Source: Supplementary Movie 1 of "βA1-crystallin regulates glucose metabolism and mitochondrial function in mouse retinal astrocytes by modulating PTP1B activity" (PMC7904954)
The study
The authors ask whether the two protein isoforms made from the gene Cryba1, βA3-crystallin and βA1-crystallin (identical except for 17 extra amino acids at the start of βA3), have different roles in retinal astrocytes, including under high glucose. They use mouse astrocytes, gene-edited mice and human samples.

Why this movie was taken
To follow each isoform separately in living cells. Human iPSC-derived astrocytes were transfected with βA1-crystallin-mCherry (panel A, left) or βA3-crystallin-mCherry (panel B, right). 30 mM glucose was added immediately before imaging. The signal is mCherry fluorescence, marking the tagged crystallin; the blue-to-green/yellow colours look like an intensity scale, but the paper does not give the colour key. Swept-field confocal stacks were taken every 10 min and deconvolved, and the midplane of each stack is shown. The printed clock runs from 0 to about 6 h 20 min (39 frames). Scale bar 10 µm.

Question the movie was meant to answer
Where in the cell is each tagged isoform found, and does its distribution change over time?

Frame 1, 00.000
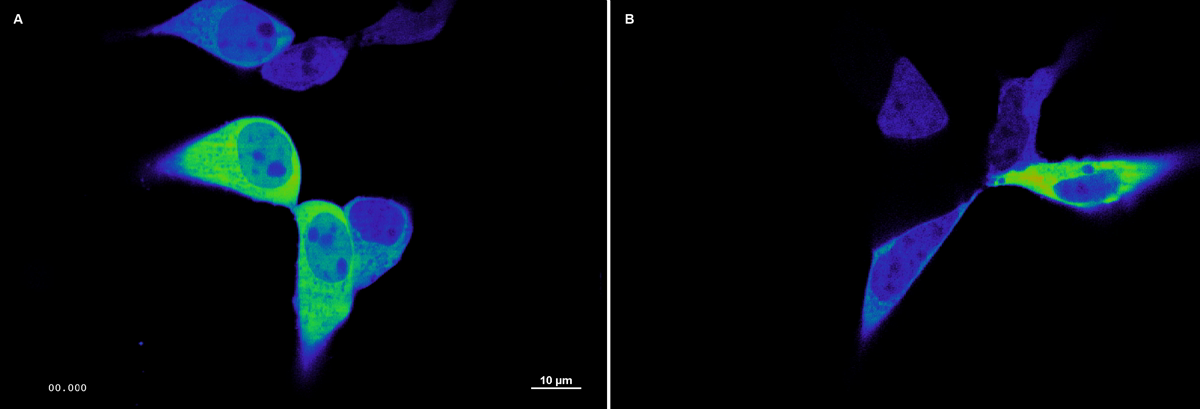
These human astrocytes carry one or the other product of Cryba1, which in its native setting yields both isoforms from a single mRNA by starting translation at two different AUGs. βA3 therefore differs from βA1 only by 17 extra N-terminal residues, enough perhaps to add a targeting signal or a binding site. In other work, βA3/A1-crystallin supports lysosomal acidification in astrocytes through the V-ATPase. Expressing each isoform separately, with 30 mM glucose just added, tests whether that N-terminus changes where the protein resides or moves under a diabetes-like load.

At this baseline, both fusions are mainly cytoplasmic. In the two strongest βA1 expressers, the protein fills the cell body and also occupies the nucleoplasm at a lower level, while largely sparing the nucleoli. At roughly 50 kDa, the fusion is probably near the limit for passive passage through nuclear pores. Small cytoplasmic voids are likely organelles that exclude it. The brightest βA3 cell concentrates protein around a clearly dimmer nucleus, beside a round, vacuole-like void.

Neighbours differ widely in signal, as expected from uneven plasmid uptake, and one βA1 cell also has a dim nucleus. Isoform differences must therefore be judged within cells over time. No glucose response can be read yet.

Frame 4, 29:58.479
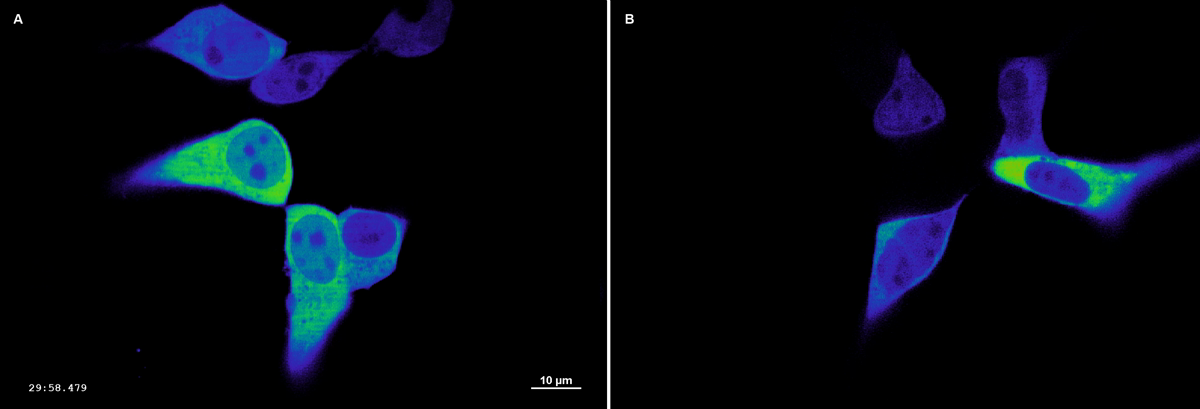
In the first half hour the astrocytes reshape while both crystallin isoforms keep the compartments they started in. The βA1 fusion keeps the same pattern of bright cytoplasm, intermediate nucleoplasm and largely excluded nucleoli. In the brightest βA3 cell, the nucleus remains much dimmer than the cytoplasm. Neither isoform visibly gathers into puncta or shifts between compartments, so high glucose has not triggered a rapid relocation on this timescale. The cytoplasm of the strongest expressers does dim, in both groups, so this is not isoform-specific; bleaching or a change of focus could explain it.

The clearest event is in the βA3 group, where the fine contact between the lower cell and the brightest cell thins, then parts by 30 min. The lower cell's tip shortens, and the facing end of the bright cell becomes blunt as its nucleus moves toward it. Actomyosin tension pulling on a weakening adhesion probably drives this, as in ordinary motility; without a normal-glucose control it cannot be attributed to glucose. The two brightest βA1 cells stay joined at a corner throughout. The βA3 cell's vacuole-like void is no longer visible, but it may have left the midplane. Nucleoli change position in several cells, consistent with nuclear rotation or a shift in plane.

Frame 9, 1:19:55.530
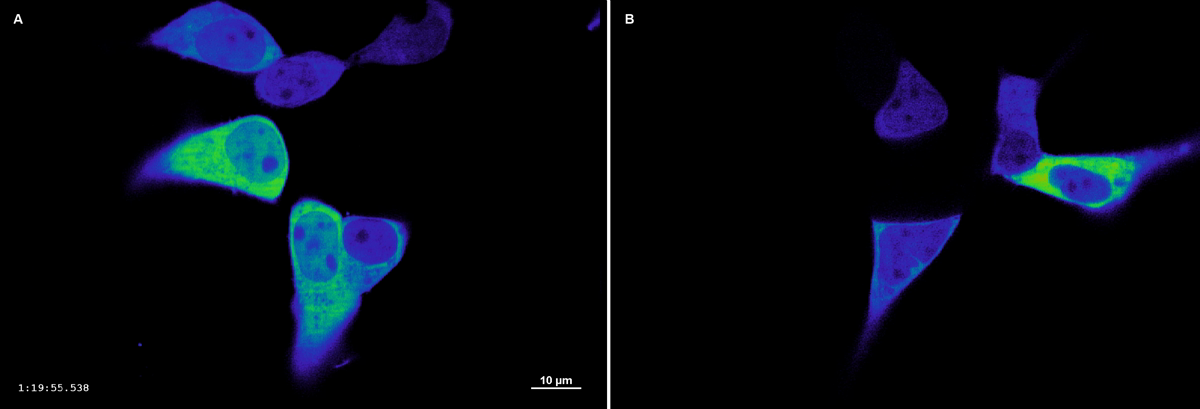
Over these 50 minutes the astrocytes reshape strongly and two of them part, yet neither isoform settles into a new compartment. The two brightest βA1 cells, joined at a corner since baseline, are held by only a thin strand at 40 min and are about 2 µm apart by 50 min. The facing edge of the lower one rounds up afterwards, as expected when tension is released at a lost adhesion. Both keep their cytoplasm–nucleus pattern.

At 40 min the brightest βA3 cell pushes out a rounded, fusion-filled bulge at its blunt end, probably a pressure-driven bleb, and it is gone by 50 min. Its nucleus becomes indented from about 40 to 60 min, then returns to an oval. The nuclear interior stays much dimmer than the cytoplasm throughout, so there is no sign of lasting envelope rupture. A round void is in plane again at 1:00, so its earlier absence did not mean it was lost. Small bright spots at the cell's lower edge at 50 min do not persist, so they are not evidence of stable puncta.

In the dim neighbour, the nucleus starts out elongated, apparently squeezed through the cell's waist, and by 50 min has moved to the end touching the bright cell. Cytoskeletal pulling or pushing probably drives this. The lower βA3 cell draws its fine tip into a corner, and from about 1:10 a faint line of fusion enters its nucleus.

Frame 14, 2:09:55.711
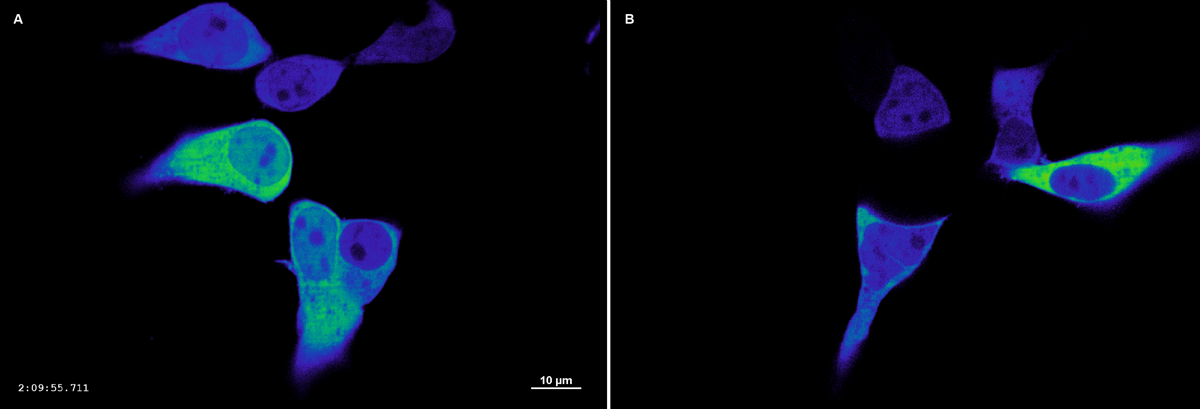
The lower βA3 astrocyte keeps remodelling under tension while its crystallin stays cytoplasmic. From about 1:50 its upper edge bows inward between two corners, as expected when contractile actin pulls on a free edge held by adhesions, and cytoplasm rich in fusion collects in one corner. Its trailing process broadens, narrows at 2:00 and broadens again, so part of this may be movement through the midplane.

The thin line of fusion running into this cell's large nucleus strengthens and persists as the cell changes shape. It is probably cytoplasm inside a fold of the nuclear envelope, though a gap between two lobes or two pressed nuclei would look similar; it need not mean nuclear import.

The brightest βA3 cell still has a dim nucleus, and fine protrusions appear where its dim neighbour touches it. In the βA1 group, signal drops in all the main cells together between 1:40 and 1:50, including two whose signal is mostly nuclear, while the βA3 cells show no such step. A shared drop in one field fits a shift of plane or illumination better than protein loss or movement between compartments, and no nucleus brightens to suggest import.

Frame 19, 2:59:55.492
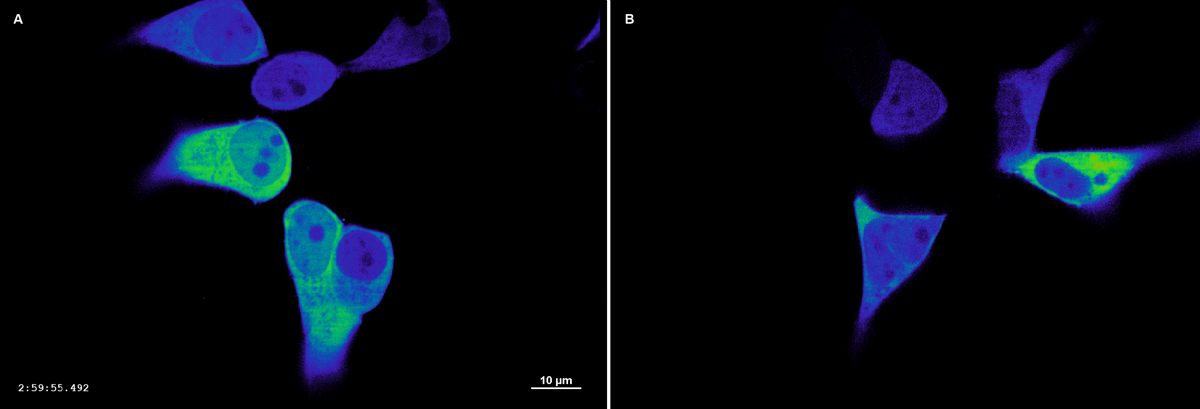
The βA3 astrocytes keep moving their nuclei and edges, but neither isoform relocates. The dim cell touching the brightest βA3 cell shows a process pointing away from that contact, strongest at 2:30, weak at 2:40–2:50 and clear again at 3:00. A faint process lay in the same direction earlier, so this is probably an existing extension thickening or passing through the midplane. Its nucleus, pressed against the contact at 2:10, stretches back along the cell body, so its earlier move was reversible, probably under shifting cytoskeletal forces.

In the brightest cell, the nucleus tilts while remaining dim. A round, fusion-poor body is distinct beside it at 2:50 and 3:00. A large vacuole is likely, perhaps the one seen at baseline returning to the midplane; its nucleus-like signal also allows a micronucleus or nuclear lobe. Small bulges on its upper edge at 2:50 are gone ten minutes later, as expected for blebs.

The βA1 cells hold their cytoplasm–nucleus pattern, with more nucleoli in plane in one bright cell. The elongated cell recovers only slightly, its nucleus at least as much as its cytoplasm, so focus can explain the recent step. Its cytoplasm stays well below baseline, however, so bleaching or protein loss remains possible for the longer decline.

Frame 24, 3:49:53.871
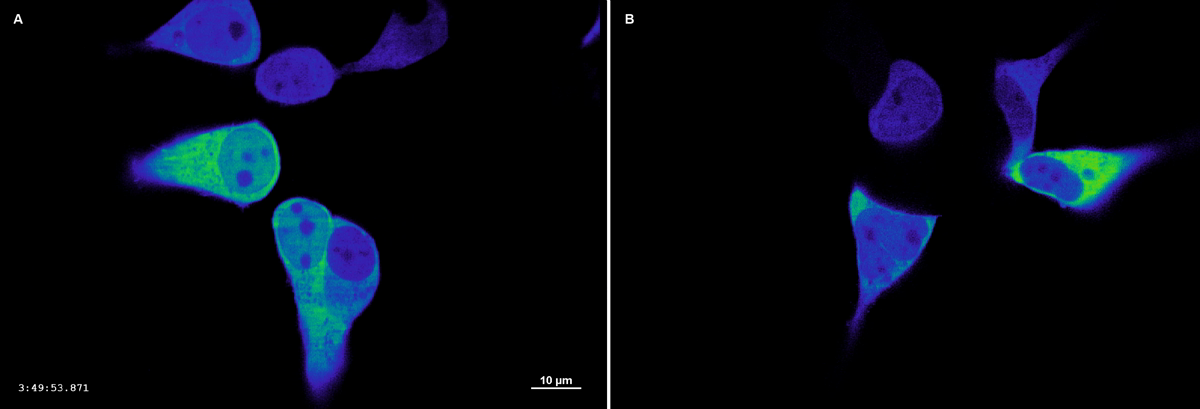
Both crystallin isoforms stay put while the cells carrying them keep reshaping, so nearly four hours in high glucose has produced no visible relocation. The bright tailed βA1 cell draws its cytoplasm into a narrower taper and swings its tail, probably by shifting adhesions and contractile tension. Fusion-rich streaks between small voids run along the taper, as expected if organelles excluding the protein align with the cytoskeleton. Its nucleoplasm stays intermediate and its nucleoli poor in fusion. Small bulges at the elongated cell's tail at 3:10 are gone by 3:20, and that tail then narrows.

The brightest βA3 cell's nucleus moves to the end touching its neighbour by 3:20, and is bean-shaped by 3:50 but still dim. The round body beside it can be found throughout, so it is a lasting structure, vacuole or micronucleus. The lower βA3 cell's process is longest at 3:20, then shortens or leaves the plane. The line in its nucleus is still traceable at 3:30–3:40 and faint by 3:50. A feature that holds the same place for more than two hours suggests a stable cleft, either a deep fold or the boundary between two lobes or nuclei; fading in one plane does not separate these.

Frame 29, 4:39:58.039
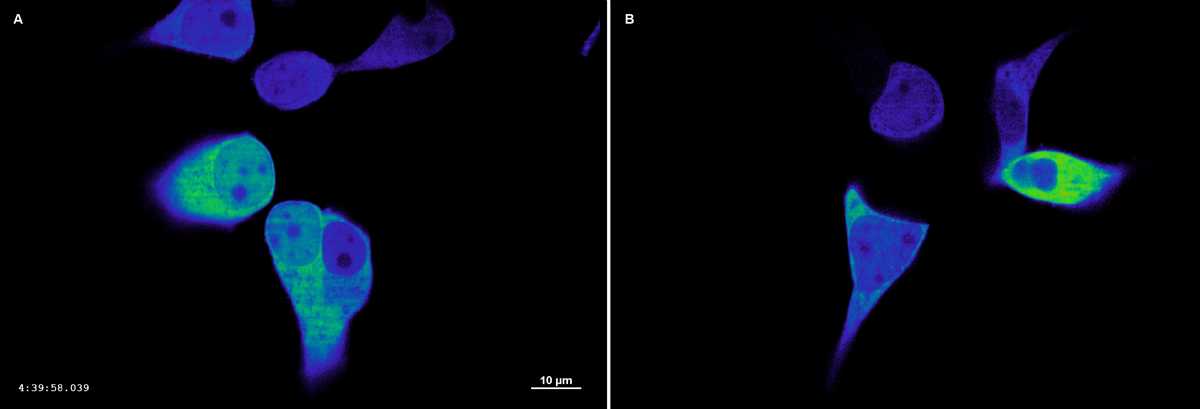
The bright tailed βA1 cell retracts and rounds while its crystallin keeps the same compartments. Its narrow tail becomes blunt and splayed by 4:00, then shortens into a broad wedge, and by 4:40 the cell body is nearly oval. The rear adhesions probably released and cortical tension pulled the cytoplasm in. The fusion-rich streaks become less aligned as the taper goes, consistent with stretch having organised them. In the elongated βA1 cell, the nucleus broadens and fills the blunt end, thinning the cap of cytoplasm there.

The brightest βA3 cell loses most of its long process from the midplane, and its cytoplasm is brightest around 4:20; compaction or a change of plane can explain this without new synthesis. At 4:40 fusion-rich cytoplasm closes around the whole of its dim nucleus. The nuclear centre has barely moved since 4:30 while its outline has become much smaller, so the plane is probably cutting nearer the nucleus's top or bottom. A division now crosses the nucleus, either a fold or the round body pressed against it; that body was unclear at 4:10, distinct at 4:20 and faint at 4:30.

The lower βA3 cell's process re-extends, fades at 4:20 and returns, favouring movement through the plane.

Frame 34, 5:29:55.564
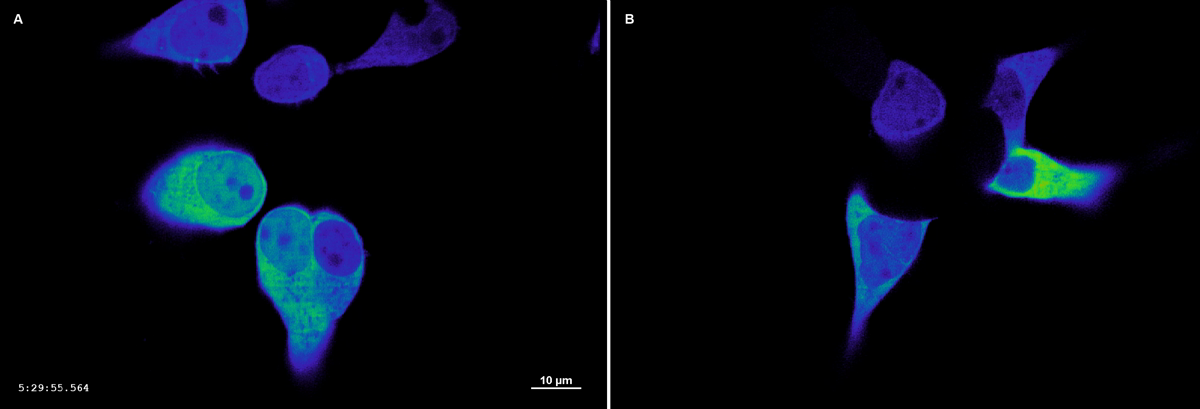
Both isoforms keep their compartments into the sixth hour, while the cells shift their edges. In the brightest βA3 cell the nucleus alternates between a small outline ringed by cytoplasm, at 4:50 and 5:20, and a larger one reaching the end that touches the neighbour, at 5:00–5:10. Its centre drifts only a few micrometres toward that end, so different heights through the nucleus explain the alternation better than the cell reversing its polarity. The division across it is gone by 4:50, which fits a fold or an adjoining body leaving the plane. The nucleus remains dim. The dim neighbour's tapered process looks blunt at 5:30; this process has faded and returned before, so its tip leaving the midplane is at least as likely as retraction. The line in the lower βA3 cell's nucleus is clear again at 5:10 and 5:30, so the cleft has lasted.

The bright βA1 cell tapers again around 5:00–5:10, then rounds, so its earlier retraction was not one-way. Below it, the elongated cell still abuts the neighbour with the dim nucleus, and the step in cytoplasmic signal between them has softened mainly because the brighter cell has dimmed. One nucleus nearly matches its cytoplasm and the other is much dimmer, so a dim nucleus is not specific to βA3. Fine spikes on another βA1 cell at 5:30 are probably filopodia or retraction fibres.

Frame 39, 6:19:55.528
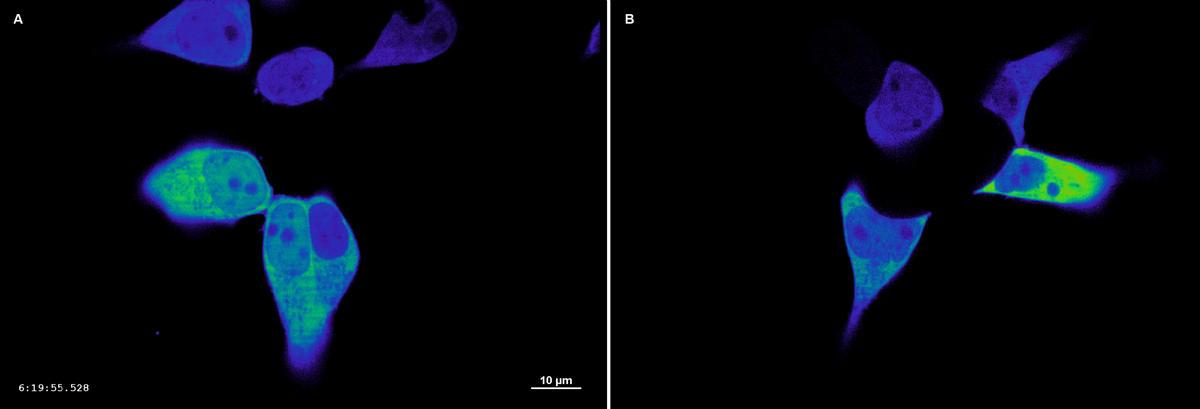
The bright βA1 astrocyte renews contact with the cell below it, from which it parted in the first hour, while both isoforms keep their compartments to the end of the movie. Its rounded front flattens into corners by 5:50–6:00, one corner meets the neighbour at 6:00, and the touch persists through 6:20. Adhesion and cortical tension probably shape this edge. A membrane-level junction cannot be judged from a cytoplasmic marker.

The dim βA3 cell does the reverse: its attachment to the brightest cell narrows to a fine neck as its opposite process lengthens, suggesting that it is being pulled thin. In the brightest cell, the round fusion-poor body returns from 5:40, is lost at 6:00, and finally sits apart from the nucleus, surrounded by cytoplasm. That favours a vacuole or micronucleus over a nuclear lobe.

The lower βA3 cell's nucleus shows its structure: at 5:40 it is notched on both sides, and at 5:50–6:00 a round profile about 3.5 µm across, with nucleus-like signal and a nucleolus-like dark spot, lies beside the main nucleus, parted by fusion-rich cytoplasm at 5:50. By 6:10 only the large profile remains in plane. A deeply lobed nucleus, or a second nucleus, is therefore more likely than a shallow fold.

Over six hours in high glucose, neither isoform visibly translocates or forms lasting puncta, though cytoplasm–nucleus contrast in the bright βA1 cells has narrowed as their cytoplasm dims. Nuclear level varies between cells within each group. Without organelle markers, finer lysosomal or mitochondrial targeting remains untested here.

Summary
Each astrocyte carries one crystallin isoform as an mCherry fusion, and both proteins behave mainly as soluble cytoplasmic proteins that enter nuclei to varying degrees and are depleted from nucleoli. The cells move while this broad pattern persists. By 30 min the lower βA3 cell has lost its fine contact with the brightest βA3 cell. From about 1:50 its upper edge bows inward between adhesions, probably under actomyosin tension. The brightest βA3 cell probably blebs at 40 min, its nucleus reaches the end touching its neighbour by 3:20, and its long process is largely gone from the midplane by 4:40. Later changes in its nuclear outline are mostly different heights through the nucleus. The two brightest βA1 cells touch at baseline, part between 40 and 50 min and touch again at 6:00; the tailed one retracts by 4:40 and tapers again around 5:00–5:10.

Levels do shift: cytoplasm–nucleus contrast narrows in the bright βA1 cells by 6:20, mainly as cytoplasm dims, starting in the first half hour. The lower βA3 cell brightens from about 2:00, nucleus included. Focus, bleaching, synthesis or compaction could contribute. One step, at 1:50, affects the main βA1 cells together and is probably a change of plane or illumination.

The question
The movie answers this partly. Both isoforms occupy cytoplasm and, at lower or similar levels, nucleoplasm (0, 2:59, 6:19). The brightest βA3 cell has a dimmer nucleus relative to its cytoplasm than the bright βA1 cells, hinting at stronger nuclear exclusion. However, one βA1 cell also has a dim nucleus, and other βA3 cells show little contrast. Neither isoform makes an abrupt move or forms lasting puncta, though the βA1 contrast narrows gradually (0 versus 6:19). Few cells, single planes, an unknown intensity scale and possible overexpression prevent a firm isoform comparison. Without organelle markers or normal-glucose controls, neither organelle targeting nor a glucose effect can be judged.

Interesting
1. Two abutting βA1 cells start with a sharp step in cytoplasmic signal that is much weaker by 6:20, although one nucleus stays dim. Most of the change is dimming of the brighter cell; its neighbour ends no brighter than it began, so the movie gives little support for exchange of cytoplasm. Overlap in depth or turnover could also contribute. Mixing differently labelled cells with a membrane marker, or photoactivating one cell, would test it.

2. Two dim βA1 cells are linked by a thin process, faint at baseline and clear from about 1:00, that appears broken by 6:10–6:20. It could be a late division bridge, a nanotube or an ordinary process. Its presence is fairly certain, its identity is not. Tubulin, actin and midbody markers would separate these.

3. Nuclear shape may be unusual in two βA3 cells. A line in the lower cell's nucleus persists from about 1:10 to 5:30, and at 5:50–6:00 two nucleus-like profiles lie there, so a deeply lobed nucleus or two nuclei is likely. A round, fusion-poor body in the brightest cell comes and goes from the midplane, lying beside the nucleus at 2:59 and apart from it at 6:19; a vacuole or micronucleus is plausible, with moderate confidence that it is the same body. Full stacks with DNA, lamin and LAMP1 markers would decide both.

